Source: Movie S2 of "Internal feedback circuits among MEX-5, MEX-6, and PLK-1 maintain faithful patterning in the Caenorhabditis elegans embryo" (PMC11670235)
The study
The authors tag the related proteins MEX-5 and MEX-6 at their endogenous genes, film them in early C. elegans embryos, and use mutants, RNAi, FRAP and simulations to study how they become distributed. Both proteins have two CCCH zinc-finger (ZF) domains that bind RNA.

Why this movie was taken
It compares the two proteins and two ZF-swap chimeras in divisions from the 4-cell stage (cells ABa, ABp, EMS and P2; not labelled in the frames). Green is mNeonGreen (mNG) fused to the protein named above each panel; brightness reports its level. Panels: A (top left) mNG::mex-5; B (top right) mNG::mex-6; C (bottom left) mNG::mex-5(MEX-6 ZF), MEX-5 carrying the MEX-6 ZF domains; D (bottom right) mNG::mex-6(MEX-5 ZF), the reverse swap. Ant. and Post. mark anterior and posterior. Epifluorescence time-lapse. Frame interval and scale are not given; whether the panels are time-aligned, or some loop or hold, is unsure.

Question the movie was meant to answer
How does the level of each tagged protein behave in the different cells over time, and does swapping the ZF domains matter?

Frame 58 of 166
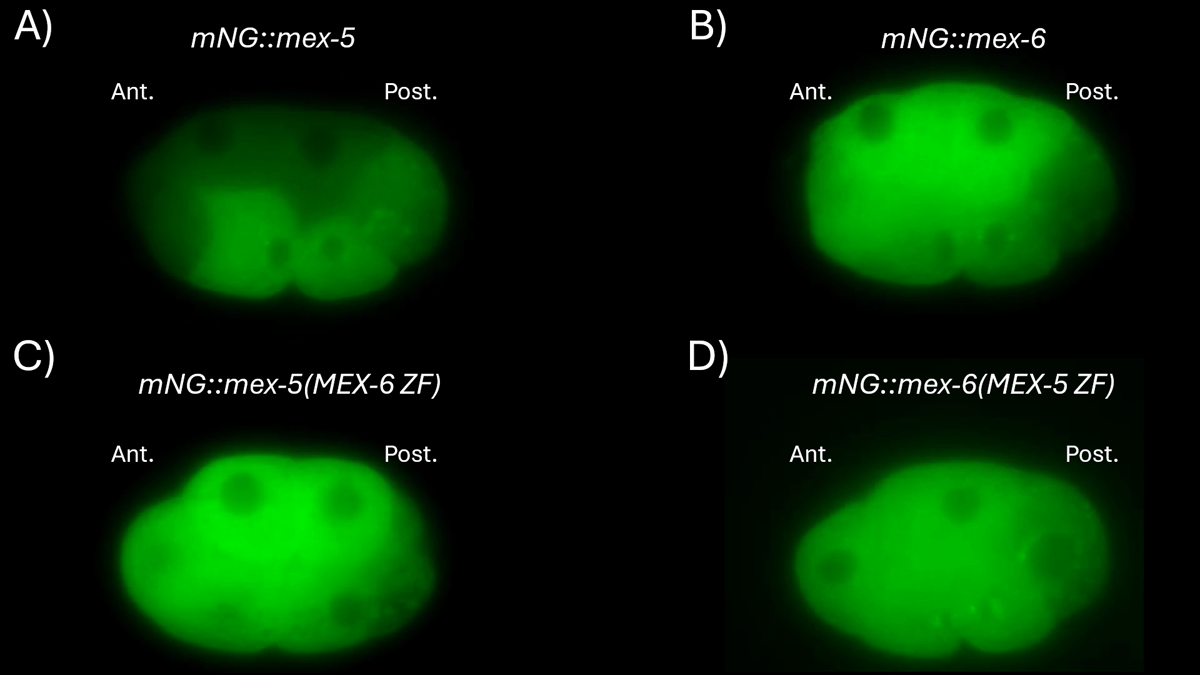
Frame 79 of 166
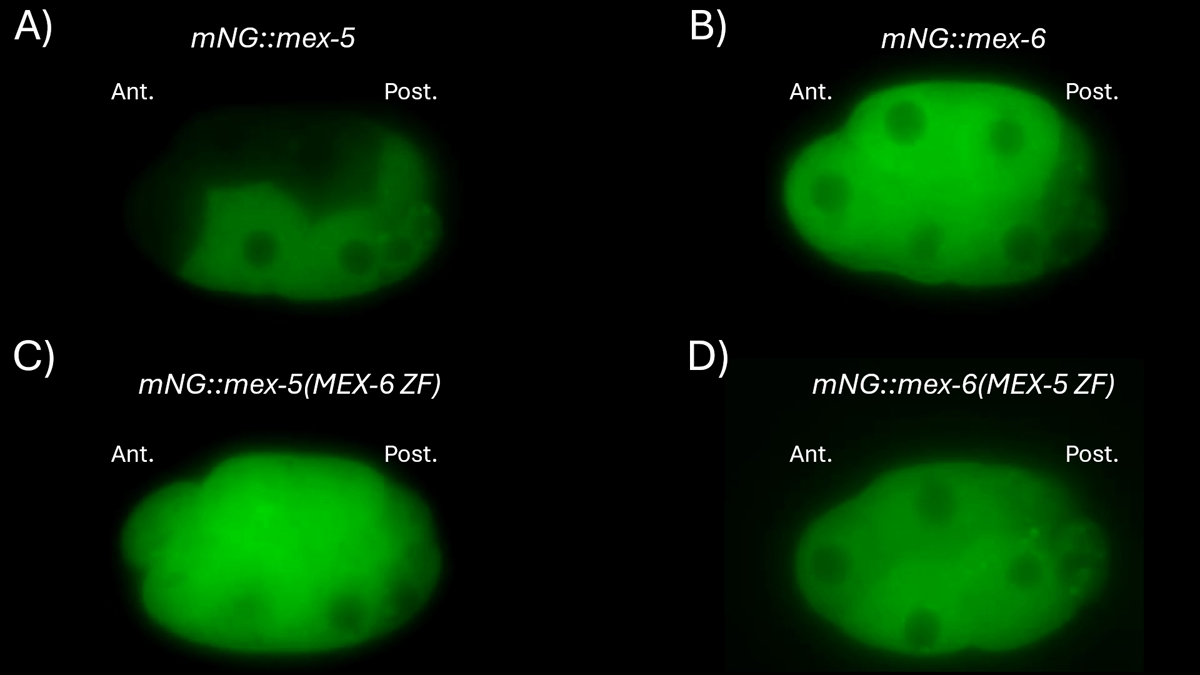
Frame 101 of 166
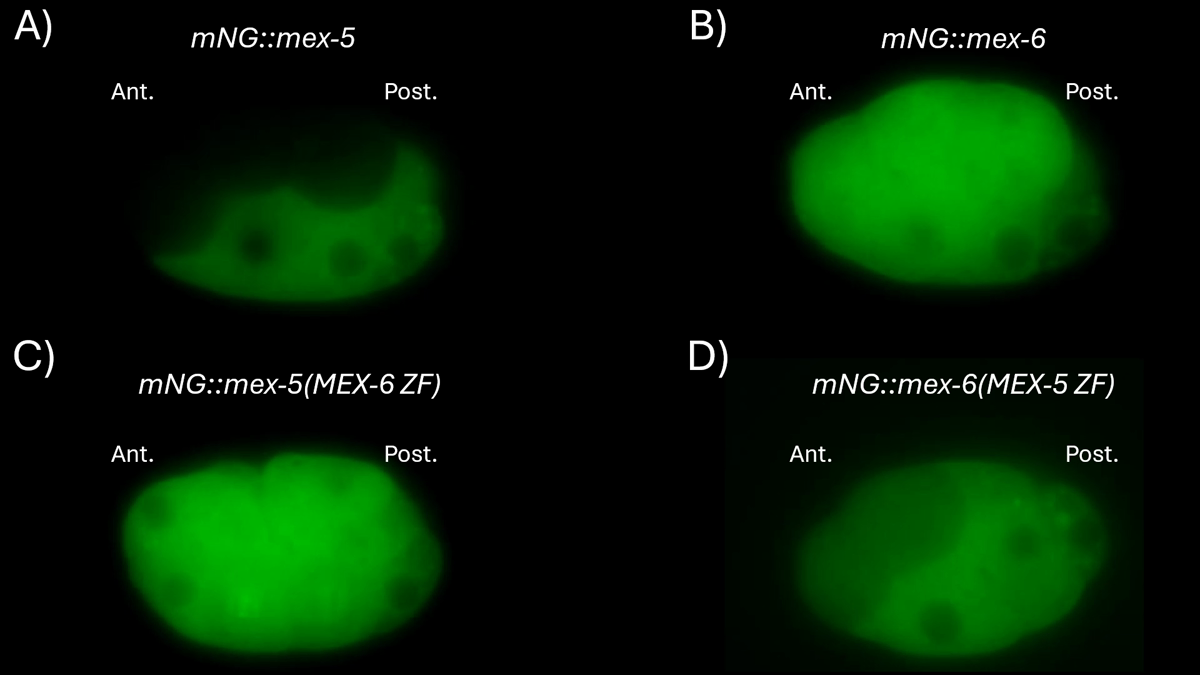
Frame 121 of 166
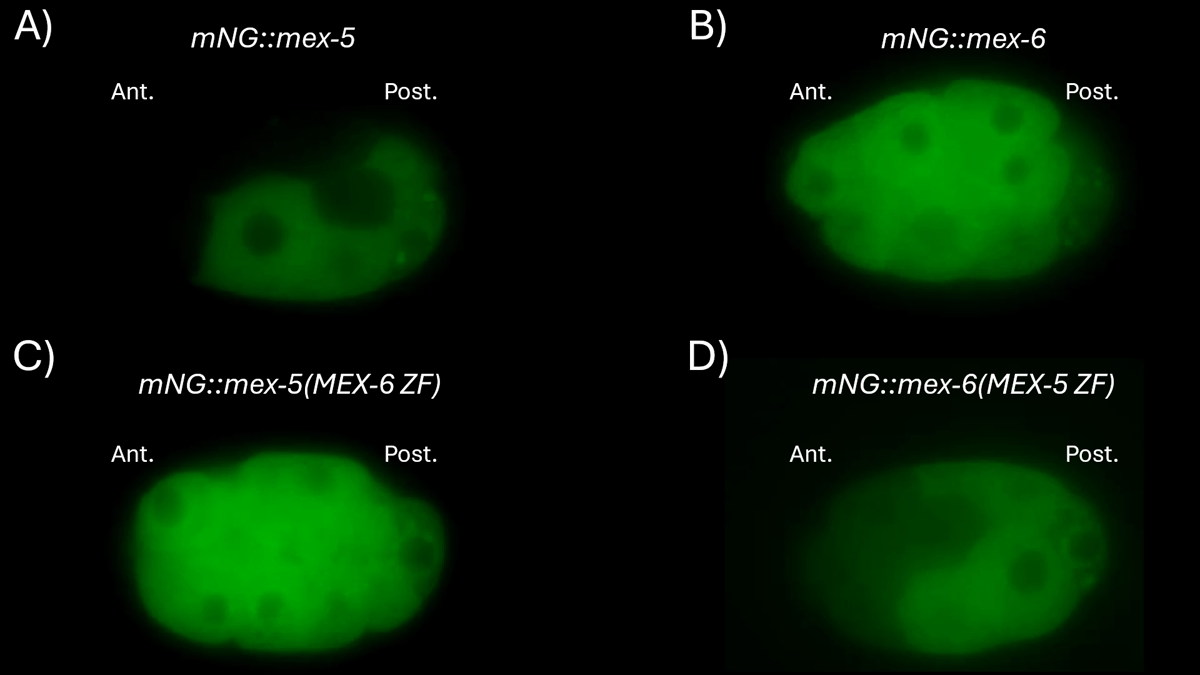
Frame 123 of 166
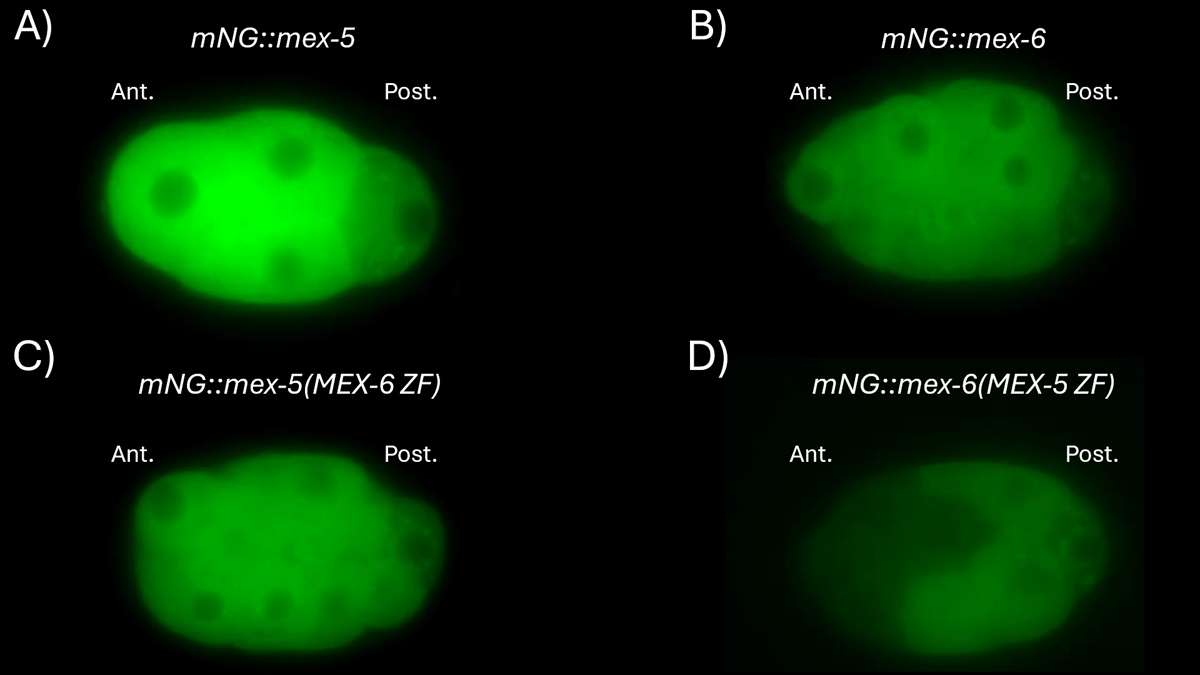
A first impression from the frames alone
The chimera clears AB late and stops at a residual plateau. Seen: MEX-6 carrying MEX-5's fingers keeps much of its AB protein after the first AB division, drops clearly below MS/E only in the following interphase, and then appears to level off, while MEX-5 becomes almost invisible in AB. Inference: MEX-5's fingers permit clearance, but the flanking MEX-6 sequence may set onset or completeness, through phosphorylation, RNA binding or PLK-1 binding. A plateau could mean a protected pool or a short window of degradation activity. Out-of-focus light could also create the apparent floor.

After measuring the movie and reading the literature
MEX-6 with MEX-5 fingers disappears, but later
In the one filmed worm embryo whose MEX-6 carries the zinc fingers of MEX-5, the protein disappears from the anterior (AB) body cells several minutes later and more slowly than MEX-5 does in its own single embryo; the apparent leftover "plateau" is not shown, because it keeps fading and the two panels use different black levels.

What is missing comes first: there is one embryo per strain, the display scaling is unknown, and raw data or optical sections were not available. The claim below is about one chimera embryo and one MEX-5 embryo.

In the early worm embryo MEX-5 is cleared from the daughters of the AB cell while MEX-6 persists. The source paper swaps their zinc fingers and concludes that the fingers decide this. The first reader saw MEX-6 with MEX-5's fingers clear late and stop at a residue.

The late loss is there. I removed repeated images and loops and aligned embryos on reappearance of AB-daughter nuclei, with one image per minute. AB signal halves in about 7 minutes for MEX-5 (6.2-9.1) and 13 for the chimera (11.8-16.1), without overlap across 21 position and staging choices each. AB drops below EMS about nine minutes before the reference point for MEX-5 and about four and a half minutes after it for the chimera, an order no monotonic display setting can change, though the chimera also starts higher. The two MEX-6-fingered embryos stay roughly level or decline mildly; in one, AB ends 2-6% below EMS. The chimera's loss is already under way by AB mitosis and then accelerates, so it does not wait for the next interphase.

Some measurements speak against a large effect. Strongly opposite gamma settings reverse the halving-time order; extreme black-level corrections bring the ratio-based halving times to 12.9 and 13.2 minutes; and after a large background subtraction the chimera's late decay is as steep as MEX-5's.

The plateau is not shown. AB keeps falling at six of six positions, at roughly its neighbours' pace, and only the ratio is flat. The chimera panel alone has a nonzero background, while the MEX-5 panel is clipped to black. Side glow alone under-predicts the residue, so deeper out-of-focus light, autofluorescence or some remaining protein must contribute.

The favoured cause, less efficient degradation in the MEX-6 backbone, is inference. Starting dose, embryo variation and display are live rivals, and phosphorylation, RNA binding and PLK-1 binding are untested.

The paper calls the chimera similar to MEX-5 and plots no decay, yet its 4-cell stills show bright AB in the chimera and dim AB in MEX-5. The delay is visible there but unremarked. Related work describes ZIF-1 recognising PIE-1's first zinc finger in somatic cells; I found no other report of this delay.

Decisive test: decay curves from raw data for several embryos per strain, aligned on AB division. Overlap would refute the delay.

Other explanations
1. Higher starting level or load on the degradation machinery (about 25%). For: D starts at AB/EMS of about 1.5, clipped; initial slowness followed by acceleration fits saturation. Against: a simple first-order process would show the same log slope, and D's is lower before t=+6. Dose was not measured.
2. Embryo-to-embryo, temperature or staging variation (about 25%). For: n=1 per strain; staging by eye. Against: shifting each embryo by +/-1 min leaves no overlap. The published still also shows bright AB but may be the same embryo.
3. Display only (about 10%). For: D alone has nonzero background; opposite gammas reverse the order of halving times and extreme offsets nearly equalise the ratio measure. Against: the crossing order cannot be changed by monotonic scaling.
4. Weaker degradation machinery because MEX-6 itself was altered (about 5%). For: MEX-5/6 are needed for ZIF-1 translation. Against: no data here; MEX-5 is presumably intact.
5. Plateau as a protected pool. For: lateral glow under-predicts the residue, and 2 of 6 positions fall slower than E. Against: 6 of 6 positions still fall, and brightness rises toward bright cells. A small residue cannot be excluded.

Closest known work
Nearest: PMC11670235 (source; opened by passages, with Fig. 3). Same chimera, same AB loss and dependence on MEX-5 fingers. It calls the pattern similar to MEX-5. What is left as new: that in its one movie embryo the loss is later and slower.
PMC6288838 (opened by passages): ZIF-1 binds the first zinc finger of PIE-1 and drives degradation in somatic cells; MEX-5/6 are needed for ZIF-1 translation. Same degradation system; no MEX-5/MEX-6 chimera in the passages read.
PMC7859328 (opened): no match for "ZIF-1" or "degradation of".
Reese 2000, DeRenzo 2003 and Schubert 2000 were not retrieved; known only through citing text.

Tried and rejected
Comparison by frame number: panels are not stage-aligned and loop. Comparing final floors of A and D: A clips to black, D does not. Side glow as the whole residue: under-predicts it; light from cells above or below remains untested. Bleaching alone: B and C argue against it. A's ratio slopes in a check were spoiled by clipping in the code and are not used. My earlier statement that AB never drops below EMS in B or C held only for the first 28 images; extending it showed C dipping 2-6% below late, so it was narrowed. Ten literature searches were attempted across this session's topics; none returned a paper on decay of a MEX-5/MEX-6 chimera.

